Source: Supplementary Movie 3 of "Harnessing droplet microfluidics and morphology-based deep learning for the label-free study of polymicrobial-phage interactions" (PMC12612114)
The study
The authors trap bacteria in flat water-in-oil droplets on a chip, image them without labels, and use deep-learning detectors that recognise cell shape to count bacteria over time, alone or mixed, with or without a bacteriophage.

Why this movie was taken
It follows one droplet of Pseudomonas aeruginosa PA14 ΔflgK (rod-shaped, low-motility mutant) alone in LB medium at 37 °C with the P. aeruginosa phage P278, at a multiplicity of infection of 0.6 (on average 0.6 phage per bacterium). Left: brightfield image, 40x; the large circle is the droplet in its trap (trap about 60 µm across, droplet about 6 µm high; no scale bar). Green dots are software marks for cells detected as intact rods, pooled from a Z-stack, not fluorescence; some cells may be missed near the edge. Clock and cell count are printed. Right: cell count against time, drawn as the movie runs. About 2 min per frame, 0 to 538.5 min.

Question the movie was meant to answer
How do the number and appearance of the bacteria in the droplet change over time with this phage present?

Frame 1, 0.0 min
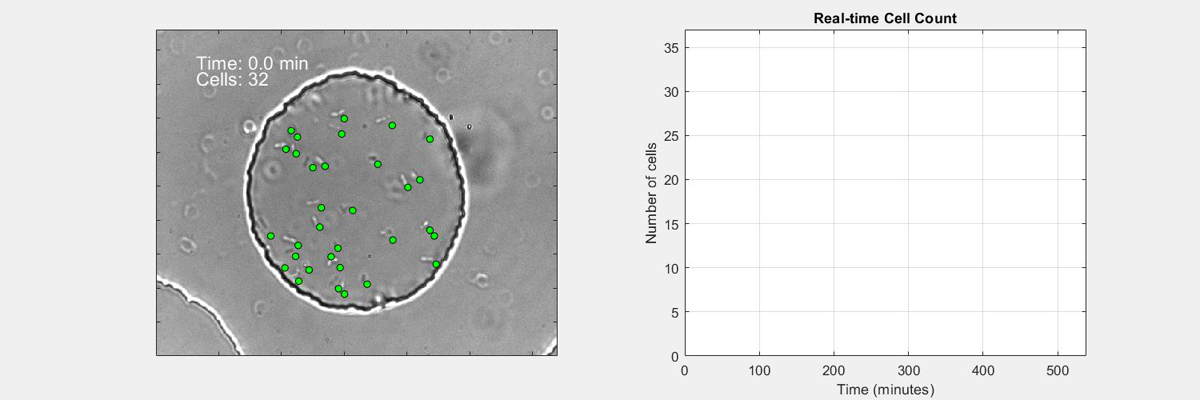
A small, sealed population of Pseudomonas aeruginosa shares its droplet with a phage that needs these cells to reproduce. In LB at 37 °C the rods would normally take up nutrients, elongate and divide. They lack FlgK, a protein joining the flagellar hook to its filament, so they cannot swim well and should move mainly by diffusion. The oil keeps cells, progeny and any released phage together in roughly 17 picolitres, so 32 rods amount to about two billion per millilitre. At that density a phage should meet a host quickly.

In a lytic infection, a phage binds the surface, injects its DNA, turns the cell to making virions and bursts it. At 0.6 phage per cell, random adsorption would infect about 45% of cells at first; the rest could divide until released progeny reach them. This droplet's actual phage number is unknown. The experiment therefore sets division against infection, with loss of intact rod shape as the readout.

At time zero the population looks intact: 32 rods are scattered singly or in loose pairs, bright or dark probably according to their depth. I see no clear rounding or debris from lysis, but virions are too small to see, and newly infected cells would probably still look normal.

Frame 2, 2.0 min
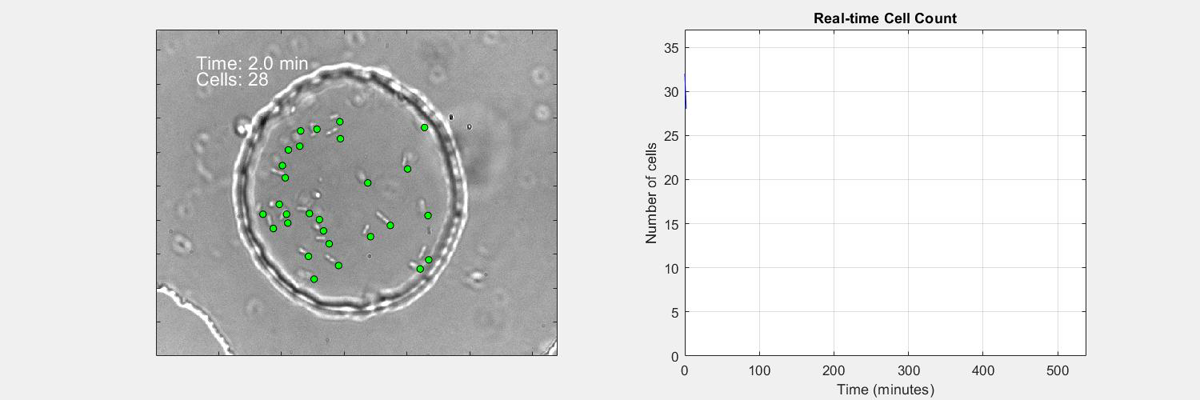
The bacteria are being stirred by diffusion while infection, if under way, remains hidden. Nearly every rod has a new position and orientation, so I cannot match individuals across the gap. That fits passive motion: a rod this size should wander roughly 10 µm in two minutes, with slight flow in the droplet possibly adding to it. Compact bright spots among the rods are probably cells tipped end-on rather than cells rounding up.

The count falls from 32 to 28, but this is probably not killing. Known lytic phages of P. aeruginosa generally need tens of minutes to make progeny, and I see no bursting or debris. Focus has shifted too, so rods near the rim or out of plane could be missed. A few longer, two-part rods may be close to dividing.

Virions diffuse much faster than cells, so at this host density many have probably already adsorbed, though nothing here shows it.

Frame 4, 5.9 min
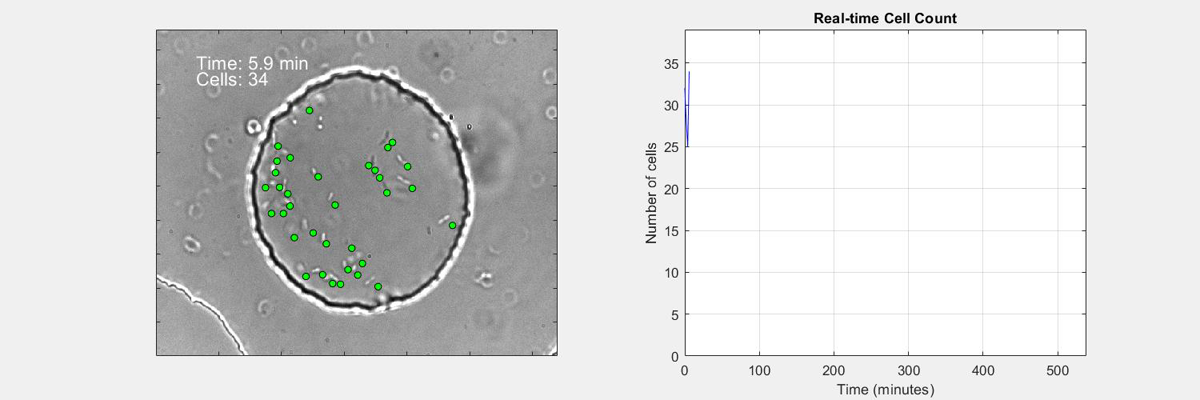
The bacteria remain a population of intact rods, with neither growth nor killing yet visible. The count dips to 25, then jumps to 34 within two minutes. Nine new cells cannot come from division that fast, since well-fed P. aeruginosa typically needs about 25–30 minutes to double. Rods that were out of focus, end-on or near the rim were evidently missed. The rebound supports the earlier view that the first drop was not lysis, and suggests the droplet held more than 32 cells from the start.

Most rods have moved again, now with many near the droplet edge and a loose group across the interior. That redistribution fits diffusion with perhaps some flow, and shows that most cells are not stuck to a surface.

Many virions have probably adsorbed by now, so infected cells would be in the latent period, with viral genes and DNA being copied inside an unchanged envelope. Uninfected cells should be elongating, but six minutes is too short to see it.

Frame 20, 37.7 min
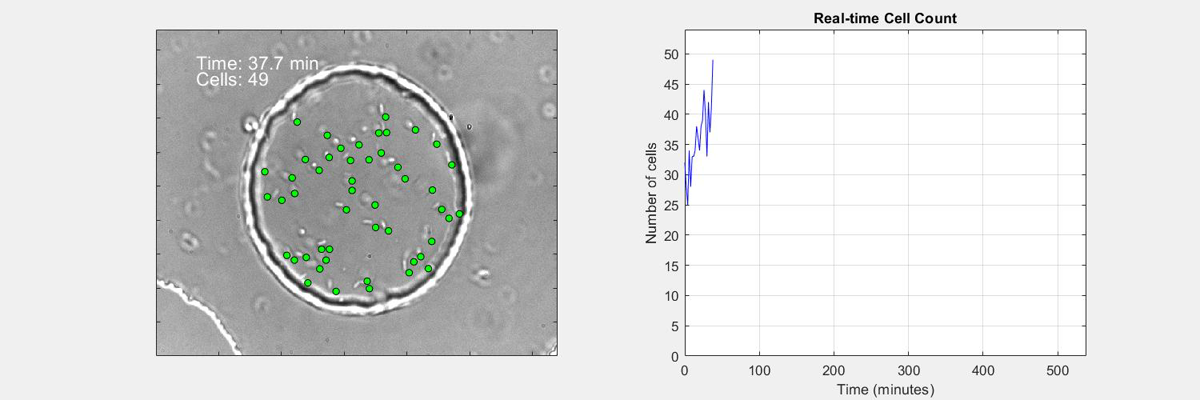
The population is now growing: enough rods are completing division to outpace any loss. The count climbs through large swings, from about 30 in the first few minutes to roughly 40, with 49 at this frame. The trend exceeds the early scatter, so missed cells alone are unlikely to explain it. Long, two-part rods appear on the way, and many cells now look like short singles, as expected if pairs have separated, although I cannot follow any one division.

The average rise of about 1.4-fold in half an hour means a doubling time near 65 minutes. That is slow for rich medium, but only modestly slower than the roughly 50 minutes P. aeruginosa averages in this study's phage-free droplet shared with Staphylococcus aureus. Much of the slowness may therefore come from life in a droplet. Lag, or infected cells that have stopped dividing while their neighbours continue, could account for the rest; the count cannot separate these.

The brief drop to 33 near 30 minutes recovers within about two minutes, too fast for regrowth, so it is not a lysis burst. Compact bright spots come and go, still fitting end-on rods. Any infection remains hidden.

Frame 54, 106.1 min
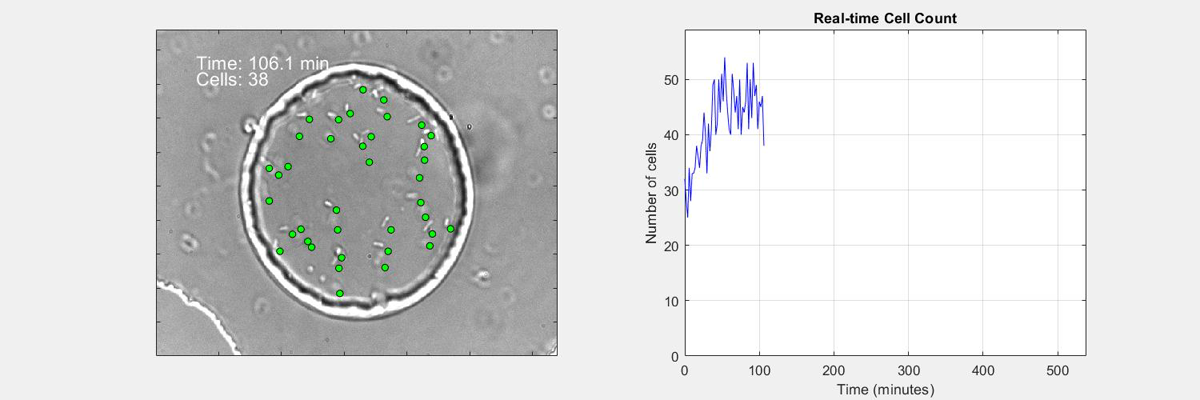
The population has stopped expanding: gains from division are now roughly matched by losses, or few cells are dividing at all. Intact rods peak at 54 near 53 minutes, then fluctuate mostly between 40 and 53 with no upward trend. Even at the roughly 50-minute doubling time of P. aeruginosa in this study's phage-free mixed droplet, this interval should have brought more than a twofold rise, so the stall is real even with missed cells.

Phage infection is a likely cause. Infected cells generally stop dividing, and a first round of lysis could be removing some while uninfected neighbours replace them. I see no clear burst, debris or ghost cells, however. Bright round bodies are more noticeable around 94 minutes, but few are evident at 106, so they could be end-on rods as easily as cells rounding before lysis. Crowding is a weaker explanation: in the phage-free droplet P. aeruginosa passes 50 cells, beside S. aureus, with the total still rising. Nutrients or oxygen may still contribute, because that culture started from far fewer cells.

The final 38 is only slightly below the recent swings, so it does not yet show collapse.

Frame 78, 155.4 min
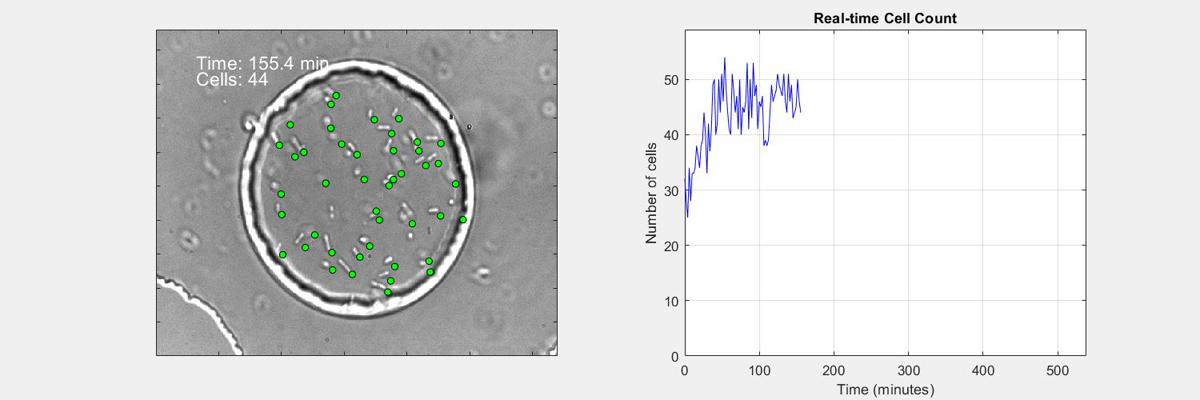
The population is holding steady: births and losses stay balanced, or most cells are neither dividing nor dying. The low of 38–39 lasts several minutes, then the count returns to 43–51 and ends at 44, within the plateau's earlier range. The dip was therefore not the start of a collapse, and much of the rebound is probably rods coming back into view.

Some rods now look longer than those at 106 minutes, including elongated or two-part cells. If real rather than a result of tilt or focus, this means growth continues while division lags, as can happen when a phage blocks division; ordinary predivisional cells would look the same.

A fast, efficient lytic phage released here should have reached nearly every host by now. Continued survival of intact rods suggests slow infection, poor adsorption or few virions, with nutrient or oxygen limitation still able to explain the stall. I see no clear lysis.

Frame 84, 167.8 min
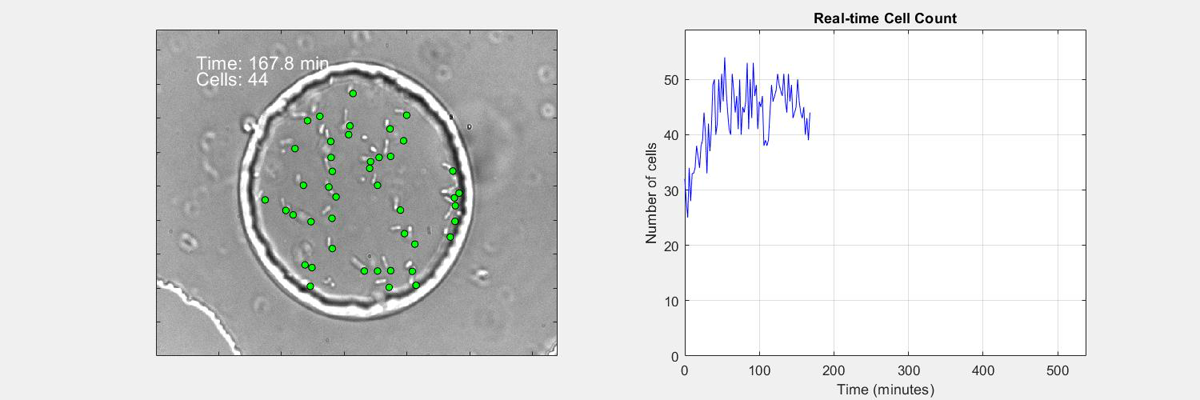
The population is still stalled, with no net growth and no clear killing. The count moves between 39 and 45 and ends where it began, at 44. The interval averages a few cells below the 45–51 typical around 120–150 minutes, but each dip recovers within about two minutes, so a slow loss is possible but not shown.

The rods have not become progressively longer. Most are short singles with only occasional long or two-part cells, which weakens my earlier suggestion that growth continues while phage blocks division. A general slowing of growth, or division matched by scattered loss, fits better.

Nearly all cells still change place between frames, so they remain free in the medium. Several rods now gather against one side of the rim. P. aeruginosa can adhere to oil–water interfaces, but drift could bring them there too; only persistence would point to attachment. Blurred round bodies come and go, more consistent with tilted or out-of-focus rods than with lysing cells.

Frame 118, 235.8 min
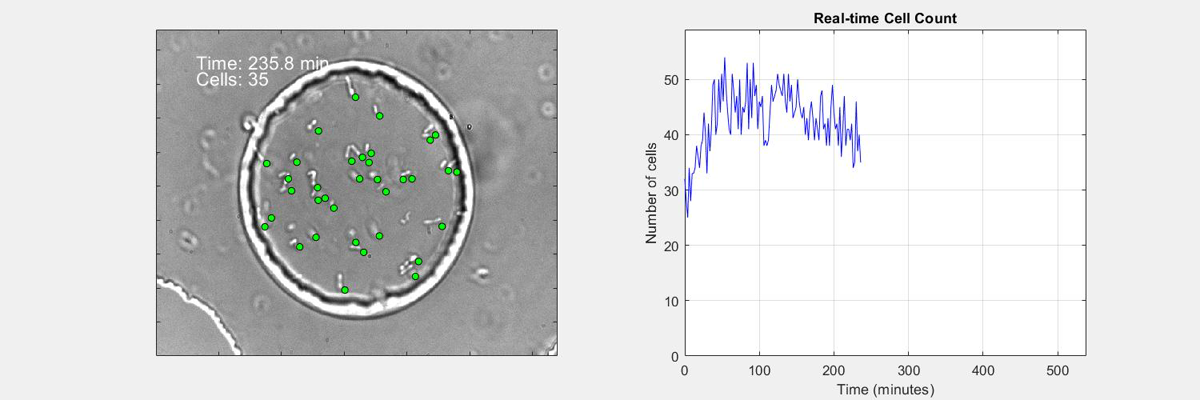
The population now seems to be shrinking slowly, with losses slightly outpacing division. The count still swings, from 34 up to 46 and back to 35 within the last ten minutes, too fast for regrowth, so 35 alone is not evidence of killing. The highs are more telling, because missed cells mainly lower the count: they slip from about 51 near 130 minutes to 46–49 here, while the typical value falls to about 40.

That gradual loss fits scattered, unsynchronised lysis, perhaps with a few cells still dividing. Slow death or adhesion without phage killing could look similar. Most remaining cells are sharp, normal-length rods, and I see no clear bursting or ghosts.

More rods now lie in side-by-side groups or angled pairs, which could be unseparated sisters or sticking cells; some carry no mark, so clumping may exaggerate the decline. Rods recur at the same side of the rim, but their number and arrangement keep changing, which argues against firm attachment.

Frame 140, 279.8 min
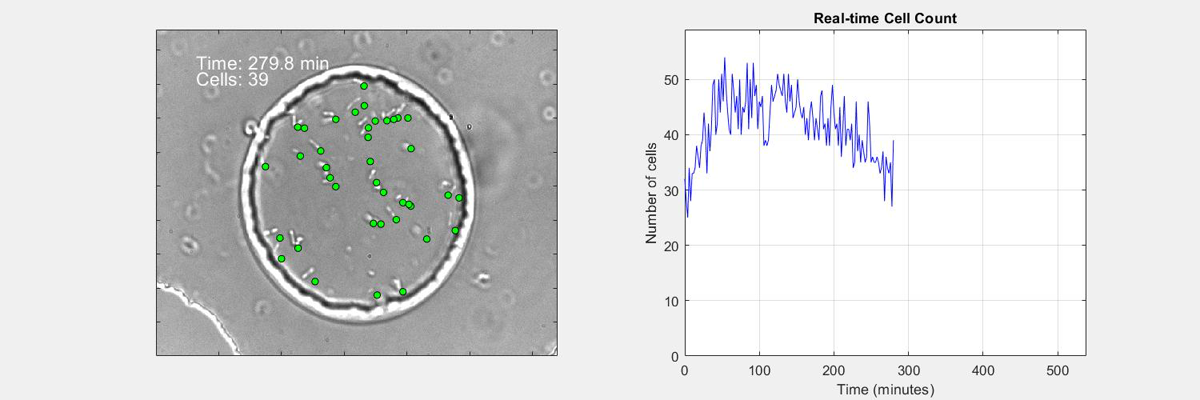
The population is probably still shrinking slowly, but the rods are also spending more time pressed together, which makes the loss look larger. Apart from a brief rise to 46 near 246 minutes, the count stays around 33–37, below the roughly 40 typical before. Dips to 28 and 27 each recover within a few minutes, the last to 39, so they reflect missed cells rather than bursts of killing. At the first dip, near 268 minutes, tight knots of four or five rods carry only about two marks each.

Losing about five counted cells in 44 minutes is much gentler than a synchronised lytic wave. One burst commonly frees tens of virions, enough to reach every host in this tiny volume. The survivors may be poorly susceptible, or growing so slowly that phage replication drags; productivity of infection generally falls with host growth rate (PMC10761892).

Most remaining cells are still intact rods. Compact bright bodies and faint specks appear among them, possibly rounding cells or debris, but none persists long enough to trace to a dying rod. The gathering at one side of the rim has dispersed by 280 minutes, which weakens the case for firm attachment to the oil interface, but small knots keep forming, so weak sticking between cells is possible.

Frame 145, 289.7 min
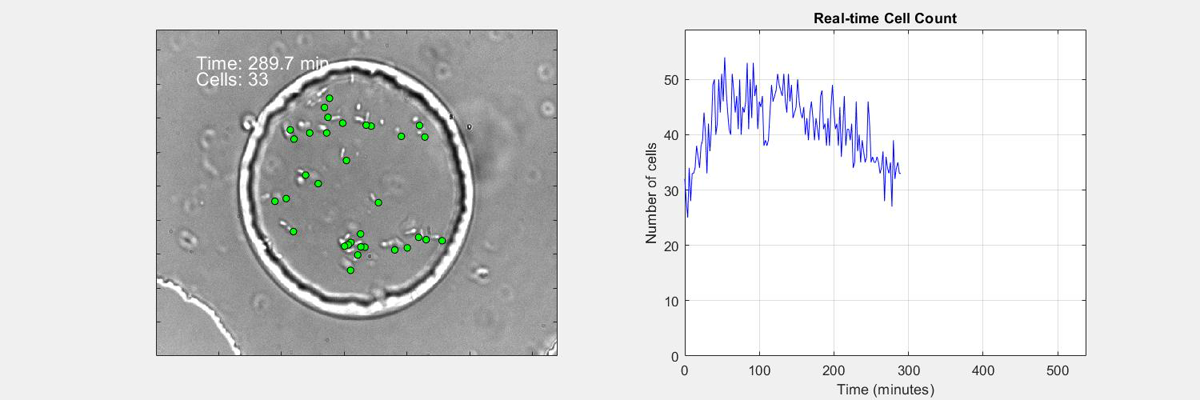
The population holds roughly level for these ten minutes, with no burst of killing. After the single reading of 39, the count stays at 32–35, much like the preceding half hour, so that drop is probably detection scatter rather than six deaths.

The rods are spending much of their time in company. Small side-by-side groups appear in several places, and by the end about eight cells are packed into one cluster between the droplet centre and the rim, while the middle of the droplet is sparse. Nearly all other cells keep changing position, so drift could simply have gathered them. If the cells do stick, Pel polysaccharide, which PA14 can make, or DNA from lysed cells could be the glue, but neither is visible. Persistence of the cluster would separate adhesion from chance.

Crowded rods are harder to count, so clumping may deepen the apparent decline. Most cells remain short and intact; the few bright round bodies do not persist long enough to be followed to lysis.

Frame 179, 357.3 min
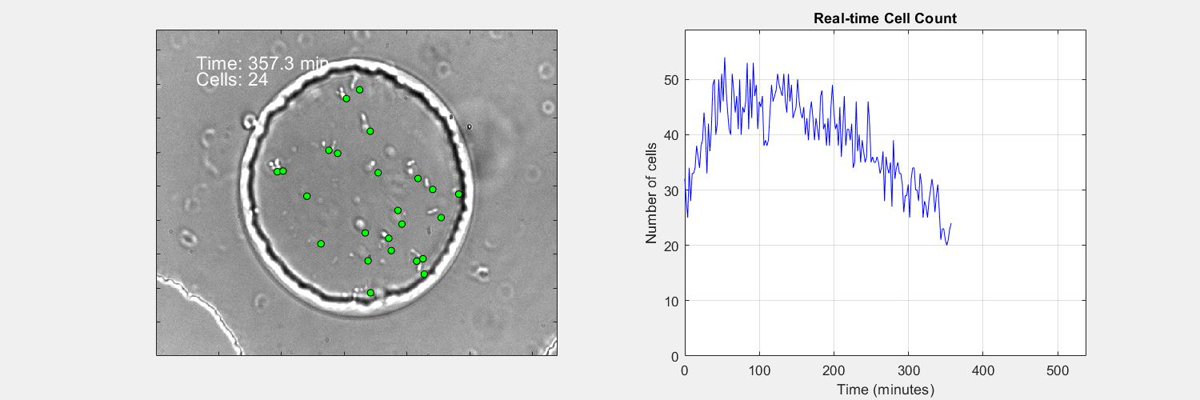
The population is losing intact rods, with phage lysis becoming the better explanation, but clumping makes the fall look steeper than it is. The count stays near 25–34 until about 341 minutes, drops to 20–23, and ends at 24. The low values have lasted about 15 minutes, longer than most earlier dips. Many of the cells are packed, however: at 353 minutes roughly thirty bodies can be made out against 21 marks.

The dense cluster of 290 minutes had dispersed by about 302, but smaller ones keep forming. From about 343 minutes a compact knot of about four to six rods recurs in frame after frame near one side of the rim. Free rods would scatter by roughly ten micrometres between frames, so these cells are probably stuck together, perhaps by polysaccharide or by DNA from lysed cells; neither is visible.

Nutrient limitation could stop division, but starved P. aeruginosa generally stays intact for hours, so it explains disappearance poorly. The droplet is emptier than at its peak even allowing for clumps. Small specks and compact round bodies among the remaining rods could be lysis remnants, though I cannot trace one to a bursting cell. The gradual fall suggests unsynchronised infections rather than one wave.

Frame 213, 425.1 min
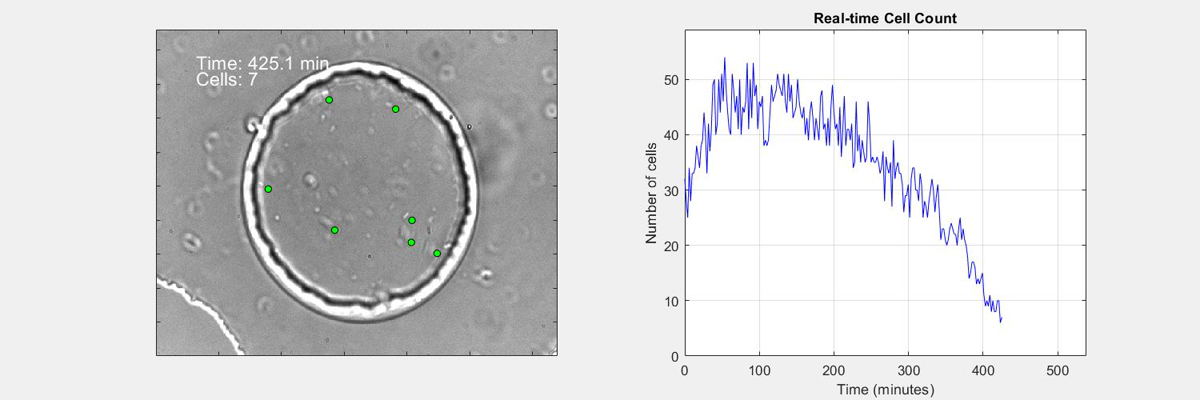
The phage infection has now probably overtaken the population: intact rods are disappearing much faster than any remaining division can replace them. The count holds at 20–25 until about 377 minutes, drops to 14 by 381, holds at 13–17 until 399, then falls to 9 by 403 and to 7 at the end. Averaged across the collapse, the population halves in roughly 30 minutes, against about two hours over the hour before. The two steps may be several cells bursting close together, though the numbers are too small to call them waves.

This is no detection dip. The knot of stuck rods can be followed, drifting as a unit, until about 378 minutes; by 400 most remaining rods lie singly, so packing no longer hides many of them, and the droplet is visibly empty.

A loss that speeds up per cell fits a self-amplifying phage, with each lysis adding virions to the same sealed volume. Simple starvation would not readily do this, though a toxic build-up or prophage induction could. Poor susceptibility of the survivors now looks unlikely for most of them.

Faint, low-contrast bodies and specks become numerous among the few sharp rods and may be ghosts or debris. The marked cells look pale at 425 minutes, but sharp rods were present shortly before, so focus may explain that. I cannot trace any speck to a bursting rod.

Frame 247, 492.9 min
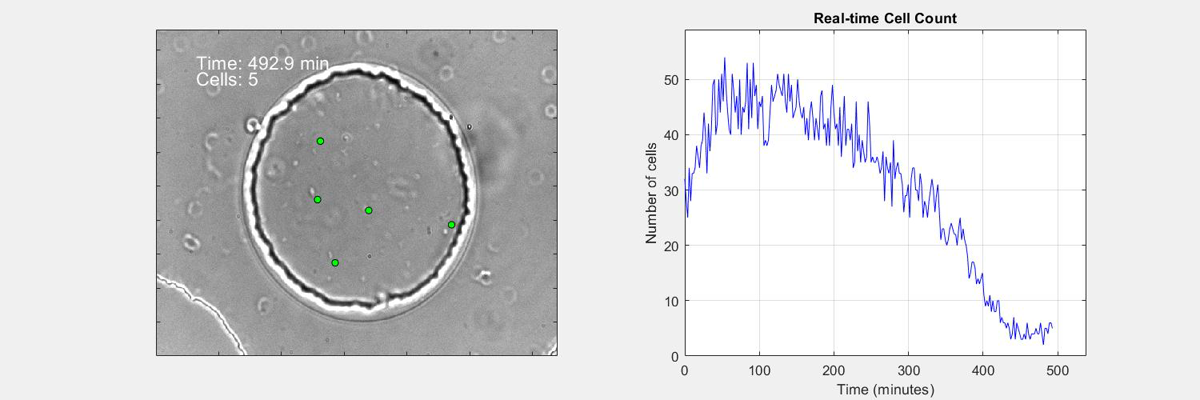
The collapse has reached its floor: almost all intact rods are gone, and the few that remain show no net growth. The count falls from 7 to 3 by 437 minutes, then stays mostly at 3–6. The dip to 2 at 481 and return to 5 are detection scatter.

A few sharp, bright rods are still visible until about 459 minutes; later ones are mostly short and pale, and some marks sit on barely visible bodies. Many small specks drift among them, fitting lysis debris, so the true number of live cells may be below the count.

Virions should remain abundant in this sealed volume, so loss that levels off suggests the remnants are dormant cells, poorly adsorbing cells or ghosts miscounted as rods. Nearly an hour without a sustained rise argues against a resistant clone growing at a normal rate. Such mutants are usually rare, so a founding population this small probably contained none. Viability itself cannot be judged from shape.

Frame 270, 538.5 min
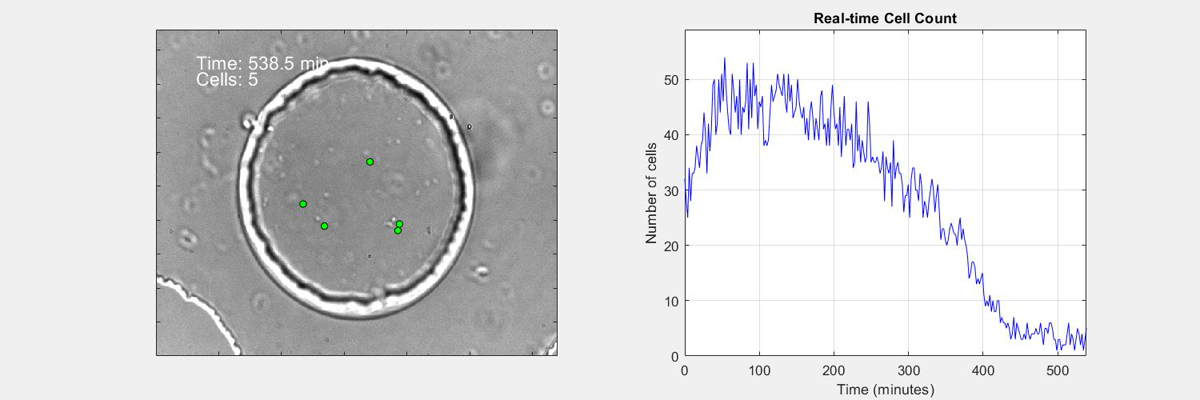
The population stays collapsed to the end, with no sign of recovery. The count scatters between 1 and about 6 and ends at 5, within the noise. Two of the final marks sit on one small clump, so they are not good evidence of two new cells.

What is left is mostly wreckage: pale specks keep drifting through the medium, and clear rods are rare. A tight group of a few bright bodies recurs from about 523 minutes, changing place between frames. It is probably one free-floating aggregate of debris or surviving cells, perhaps held by released DNA, and I cannot tell whether it is alive.

Over nine hours, the system went from brief growth to a long stall, slow loss, then accelerating disappearance. That sequence fits phage infection amplifying through unsynchronised cycles until few hosts remained. No individual burst was resolved, and a phage-free droplet would be needed to exclude death from confinement. About 100 minutes at the floor without regrowth argues against a fast-growing resistant clone, but not against dormant survivors.

